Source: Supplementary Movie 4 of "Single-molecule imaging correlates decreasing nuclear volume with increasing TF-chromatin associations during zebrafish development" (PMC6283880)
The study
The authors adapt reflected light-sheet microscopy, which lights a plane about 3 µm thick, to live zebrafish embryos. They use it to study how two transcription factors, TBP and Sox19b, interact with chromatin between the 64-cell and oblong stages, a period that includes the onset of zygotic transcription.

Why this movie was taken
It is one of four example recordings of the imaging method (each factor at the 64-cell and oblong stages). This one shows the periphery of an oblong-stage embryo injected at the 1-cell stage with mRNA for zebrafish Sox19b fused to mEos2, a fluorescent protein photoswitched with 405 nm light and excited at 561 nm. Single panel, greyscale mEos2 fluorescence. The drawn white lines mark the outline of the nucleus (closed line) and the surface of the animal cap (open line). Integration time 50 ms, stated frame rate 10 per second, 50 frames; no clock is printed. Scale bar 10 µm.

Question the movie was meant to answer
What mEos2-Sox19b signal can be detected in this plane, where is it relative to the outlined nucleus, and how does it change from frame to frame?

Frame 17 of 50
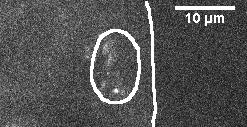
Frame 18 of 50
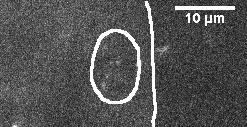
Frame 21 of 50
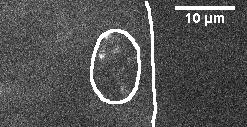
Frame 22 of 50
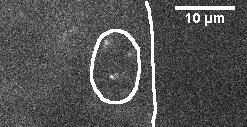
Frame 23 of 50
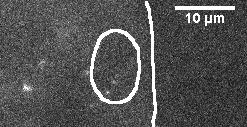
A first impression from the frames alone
One nuclear position is occupied again and again by Sox19b over more than 3 s. A signal appears at nearly the same place in frame 16 (weak), frames 26-29 (bound-like), frame 44 (weak) and frames 48-49, with a faint remnant in frame 50. By eye on the close-ups these lie within about 0.4 µm of each other. The spot of frame 13 is also close by. The notes treat these as separate events and do not link frames 16, 44 and 48 to the contact of frames 26-29. The dark gaps last about 0.3-1.4 s, most of them longer than the roughly 0.1 s mEos2 blink cited in the notes, so several molecules visiting one site is a reasonable reading. The site could be accessible chromatin, a cluster of Sox motifs or a local hub that recaptures the factor. Chance is not excluded: this end of the nucleus is generally rich in signals, and I picked the site after seeing the data.

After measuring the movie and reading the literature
Repeated Sox19b visits fit chance and blinking
Flashes of the gene-regulating protein Sox19b appear five times within about 0.4 micrometres of one point in a single fish embryo nucleus, but chance and flickering of the fluorescent label could produce this, so a favoured docking site is neither shown nor ruled out.

Sox19b helps prepare the zebrafish genome for its first transcription. If molecules kept returning to one small spot, that spot might be an enhancer cluster or hub. The first reader proposed this for a point in the lower, surface-facing part of one oblong-stage nucleus.

The sightings are genuine. There are five visits, in 9 of 50 frames: 13, 16, 26-29, 44 and 48-49. From frame 16 on they lie within 0.37 µm. Frame 44 is weak, and frame 50 has only a faint excess. Fit errors are about 0.02-0.04 µm, much smaller than the scatter, so this is a neighbourhood with two sub-positions about 0.3 µm apart, not a point, unless chromatin moved.

The controls that would settle the cause (mEos2 alone, a DNA-binding mutant, a locus label) are not available. What can be tested is chance. As if chosen in advance, five visits against about one expected is striking. But the site was picked after looking. When each randomised nucleus is searched for its own best site, five visits within 0.4 µm arise in 10-15% of them, or 5-9% with stricter detection; at tighter radii the site is unremarkable. Three other places in this nucleus have similar histories. The search misses most loose sites: five implanted visits are recovered in 87% of trials at 0.3 µm but 36% at 0.4 µm.

Some results go against pure chance. Close pairs exceed the density null in most settings, and at 0.4 µm a weak excess persists at gaps above 2 s (p 0.02-0.04, uncorrected). The strongest structure, though, is short-lived: within 0.2 µm, 10 of 15 close pairs are 3-9 frames apart, against 4.0 when times are shuffled. Permanent sites would not do that. Blinking would, since mEos2 goes dark for 0.1-0.4 s on average and sometimes for many seconds; so would quick rebinding, which these data cannot separate. The oblong TBP movie shows the same time clustering; the two 64-cell movies do not significantly. With one nucleus per condition, nothing specific to Sox19b or stage can be claimed.

The paper does not analyse revisits. Supplementary Figure 5 appears to show this moment, with our site as the unmarked neighbour, and the authors told reviewers they saw no sign of hubs. Sox19b clusters and Sox2 rebinding in enhancer clusters are known.

Conclusion: a favoured site is not demonstrated, and not excluded. Chance with uneven density and blinking is the likeliest account, about 60%; a loose binding neighbourhood about 18%, and its novel form 15%.

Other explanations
1) Loose chromatin site or small hub visited by several molecules: about 18%. For: the long-gap excess at 0.4 µm; Sox19b clusters exist in zebrafish nuclei. Against: search-corrected p 0.05-0.26 at 0.3-0.4 µm; two sub-positions; no long-gap excess at 0.2 µm (1 vs 1.7; 4 vs 2.1); the authors report no sign of hubs.

2) Mostly one bound molecule blinking or re-activated: about 17%. For: at 0.2 µm, 10 of the 15 close pairs in this nucleus are 3-9 frames apart against 4.0 with times shuffled (p<0.001; strict 6 of 8 against 2.1, p 0.006), a pattern permanent sites would not give. mEos2 off-times average 0.13-0.37 s, some dark periods last many seconds; stable residence is 2.0 s. Against, for this site: the gaps f16-26 and f29-44 are 1.0 and 1.5 s, far longer than the average off-time; bleaching is fast, 5.8 per s; time clustering is not significant at 0.4 µm (14 against 11.1, p 0.19) nor in the two 64-cell movies. Short-gap clustering is also what brief rebinding by different molecules would give, so blinking is inferred, not seen.

3) Noise or drift for the whole set: under 5%.

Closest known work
Nearest: PMC12255298 (opened, passages): Sox19b forms DNA-seeded clusters in zebrafish embryos, two at mir430, transient after mitosis. Same factor and animal; differs in being ensemble spinning-disk imaging (512-cell images). Left as new: only single-molecule revisits at the oblong stage, which are not demonstrated here.
PMC4381973 (opened, passages): single-molecule Sox2 enhancer clusters with rebinding in mouse ES cells, with a check on blinking. Same idea, other animal.
PMC3144238 (opened, passages): mEos2 blinking; mean off-times 0.1-0.4 s, some of many seconds. Can account for short-gap reappearance.
PMC7536177 (abstract only): mEos3.2 blinking over several seconds.
PMC6283880 (source, opened): as above.

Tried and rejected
- Grid of aperture traces: 3 episodes above 4 s.d. at the site, matched or exceeded at 4.5% of nuclear positions. Too coarse, not search-corrected.
- Cluster scan over link gaps, thresholds and radii: results depend on settings; joining 3-frame gaps weakens the excess.
- First positive control added visits on top of an existing track and was too easy; redone with the track number fixed.
- Null maps smoothed from the same data can absorb part of a true site (conservative).
- The strict cut weakens one point used for blinking: at 0.2 µm, gaps of 5-9 frames fall to 2 vs 0.7 pairs (p 0.17), while 3-4 frames stay at 4 vs 0.3.
- Zebrafish chromatin mobility search gave no usable number.

